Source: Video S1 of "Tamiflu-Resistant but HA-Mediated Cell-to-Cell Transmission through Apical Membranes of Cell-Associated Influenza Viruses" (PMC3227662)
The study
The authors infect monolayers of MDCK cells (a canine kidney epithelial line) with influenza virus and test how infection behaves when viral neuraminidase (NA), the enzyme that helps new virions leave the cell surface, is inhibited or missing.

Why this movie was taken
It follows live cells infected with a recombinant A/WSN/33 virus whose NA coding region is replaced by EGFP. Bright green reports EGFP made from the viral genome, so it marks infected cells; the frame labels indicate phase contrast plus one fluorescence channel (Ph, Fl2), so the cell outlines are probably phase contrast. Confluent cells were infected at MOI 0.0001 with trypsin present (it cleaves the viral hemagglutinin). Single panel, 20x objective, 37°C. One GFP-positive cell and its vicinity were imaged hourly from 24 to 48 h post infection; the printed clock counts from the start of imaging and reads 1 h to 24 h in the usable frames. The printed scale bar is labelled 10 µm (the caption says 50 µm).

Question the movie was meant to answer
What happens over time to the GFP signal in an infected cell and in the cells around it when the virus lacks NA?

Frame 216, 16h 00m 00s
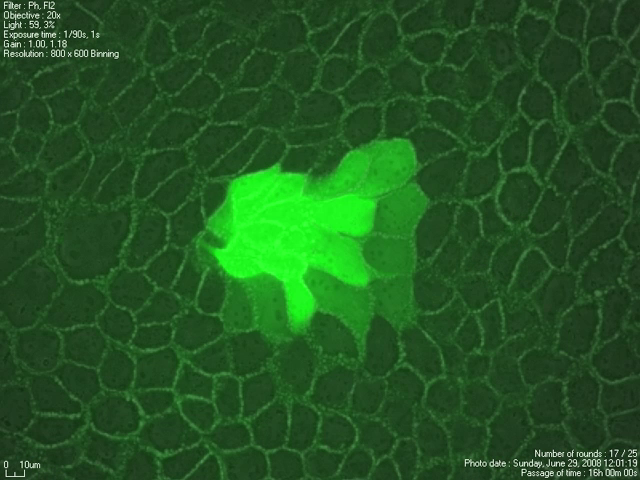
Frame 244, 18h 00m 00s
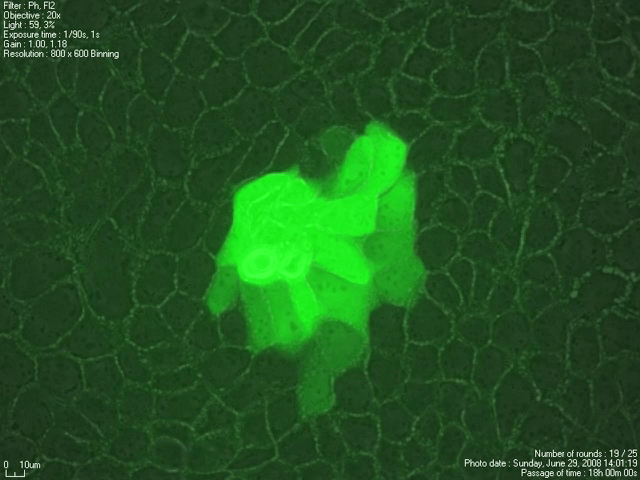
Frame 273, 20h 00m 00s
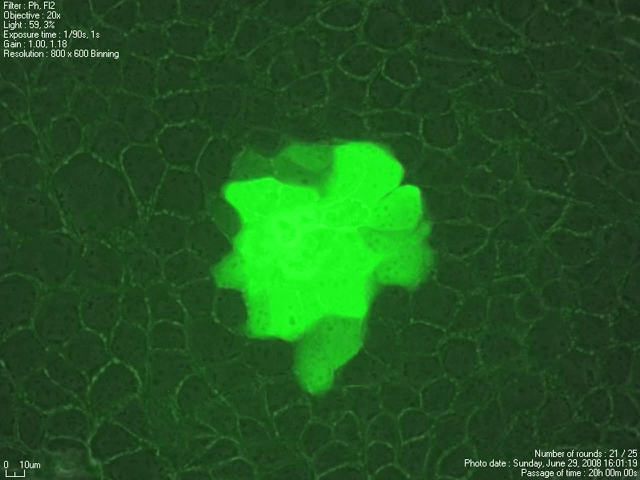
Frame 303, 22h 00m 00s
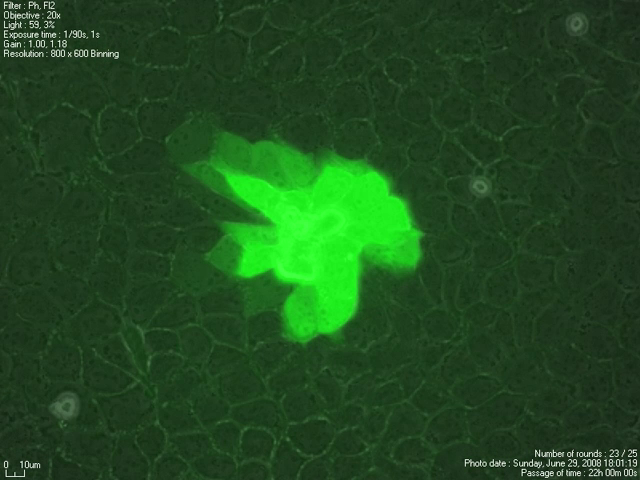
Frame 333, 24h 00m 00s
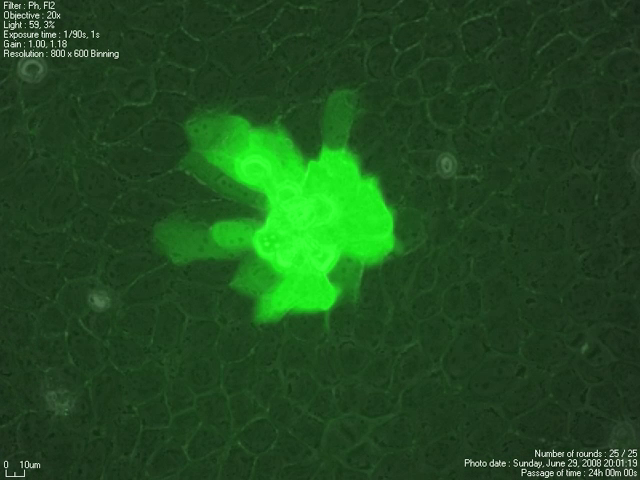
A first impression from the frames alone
Rounding and collapse follow neighbourhood rather than infection age. Seen: the first rounded profiles (17-18h) lie in the lower core and appear to be a flank neighbour and an end cell rather than clearly the founder. Between 20h and 22h a broad sector narrows and withdraws together, including lower-side cells that became positive only around 15h. Inference: if rounding were only a cell-intrinsic timer, the founder should go first and 15h recruits much later. The collapse may be collective, with a failing cell weakening or mechanically dragging out its infected neighbours. Identities are uncertain inside the saturated core.

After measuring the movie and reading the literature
Older flu-infected cells round first; patch contracts
In one spreading patch of flu-infected kidney cells, the four cells whose rounding could be traced (one only loosely) rounded about 9-14 hours after turning green, while the four infected cells along the lower side of the first rounded cells stayed flat for the next three hours, so the movie does not show that a rounding cell takes its neighbours with it.

The decisive comparison, rounding delay beside versus away from a rounding cell, cannot be made here: there is one cluster, one picture per hour, and infection age and position rise together. What can be asked is whether the movie favours contagion. It does not.

Although green saturates, the red channel carries the phase image, so borders in the bright core can be read until about 18h. One refractile ring appears at 17h and two at 18h. Traced back by eye, they are most likely the lower flank cell (green from 4-5h) and the left-end cell (about 8h), while a lens-shaped cell that is probably the founder stays flat. The first reader was therefore probably right about identity.

Of cells that visibly rounded, four could be traced, one of them loosely, and all four took about 9-14 h from EGFP onset. This is a biased sample. Against a fixed clock, the probable founder had been visible for at least 16 h and was flat, and the upper flank cell was lost from view.

Neighbours give a direct check. Four of four infected cells along the lower side of the rings, and one to the right, contain no phase-bright pixels in any image from 17h to 20h, whereas boxes on visible rings contain 33-79%. Being next to the first rings did not make them round within three hours; a slower effect is untested. In the no-trypsin movie the one flat infected cell followed rounds without infected contacts.

The later withdrawal is real but mixed. The footprint falls 25% between 19h and 22h, yet the patch also moves about 14 px left and 24 px up. At 22h a new crescent appears, while a bright left piece and the lower-right cell are flat and a faint cell fills the gap. Which cell made the crescent is unknown, so a local pull at 21-22h is not excluded. Inward movement of the uninfected sheet could not be measured.

The source paper describes only spread. Figure 2 prints the contraction without comment; Figures 1, 4, 5, S1 and S2 are fixed fields, and text searches found no mention of rounding or death. The nearest opened work is collective extrusion of Listeria foci in MDCK sheets, with en-masse loss of measles foci a second relative. I judge this variable, age-related rounding with patch contraction at about 60%: a one-cluster case of a known kind.

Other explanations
1) Contagious or dragged rounding (first reader). For: rounded profiles are contiguous; lower-left edge withdraws within 1-2 h next to a new crescent; founder probably not first. Against: age and position are confounded, so contiguity is expected anyway; 4 of 4 lower-side neighbours flat for 3 h after the first ring; 1 of 1 S2 cell rounds alone. About 0.15 as the main cause.
2) Squeezing of the focus by uninfected cells. For: heaped core, smaller footprint, a faintly green cell advancing into the gap. Against or missing: matching of the uninfected sheet failed (10-43 of 360 tiles), so inward flow is untested. About 0.15 as main cause; compatible with the first explanation.
3) GFP loss by lysis or leakage. For: thresholded green sum 518 to 404 (-22%). Against: mean GFP in the footprint is nearly constant (136 to 141); saturation leaves it open. About 0.06.
4) Focus, drift or display artefact only. For: focus varies from hour to hour and the patch drifts. Against: rings show in the phase signal and the footprint stays low at 22-24h. About 0.04.

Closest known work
Nearest opened: PMC9257086: Listeria foci in MDCK monolayers are squeezed and collectively extruded by uninfected cells, forming mounds at about 24 h. Same: MDCK, an infected patch gathering into a heap. Differs: bacterium; mechanics measured there, not here.
PMC11852777 (opened): measles infectious centres, made by direct spread, detach as a unit from airway epithelium. Differs: virus, tissue, whole-unit detachment not seen here.
PMC10066035 (opened): enterovirus A71-infected cells round and extrude by force sensing, mostly solitary; colon organoids.
PMC7592918 (opened): influenza-infected MDCK death rates best fitted as time-dependent and independent of cellular multiplicity (fitted infected-cell rate decreases with time, so it does not itself support a fixed late timer); no spatial tracking.
PMC10108703 (abstract only): extrusion cascade in EGFR-mutant fly embryos, nearest form of the contagious reading. PMC11998495 (abstract only): S1P-driven shedding of measles-infected cells.
Left as new: only a one-cluster description of rounding order and a 25% contraction in an influenza focus lacking NA.

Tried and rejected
Sheet drift by phase correlation gave inconsistent shifts. Template matching of the uninfected sheet matched only 10-43 of 360 tiles, some on compression texture in the saturated patch; not used either way. Total GFP as a mass balance rejected because of saturation. Absolute brightness threshold for rings missed defocused rings at 19h; replaced by local contrast. My earlier statement that the ring-touching recruits stayed flat for at least four hours was too wide: individual cells are followed for 17-20h only. Tracing through 10-12h and after 20h remains uncertain.

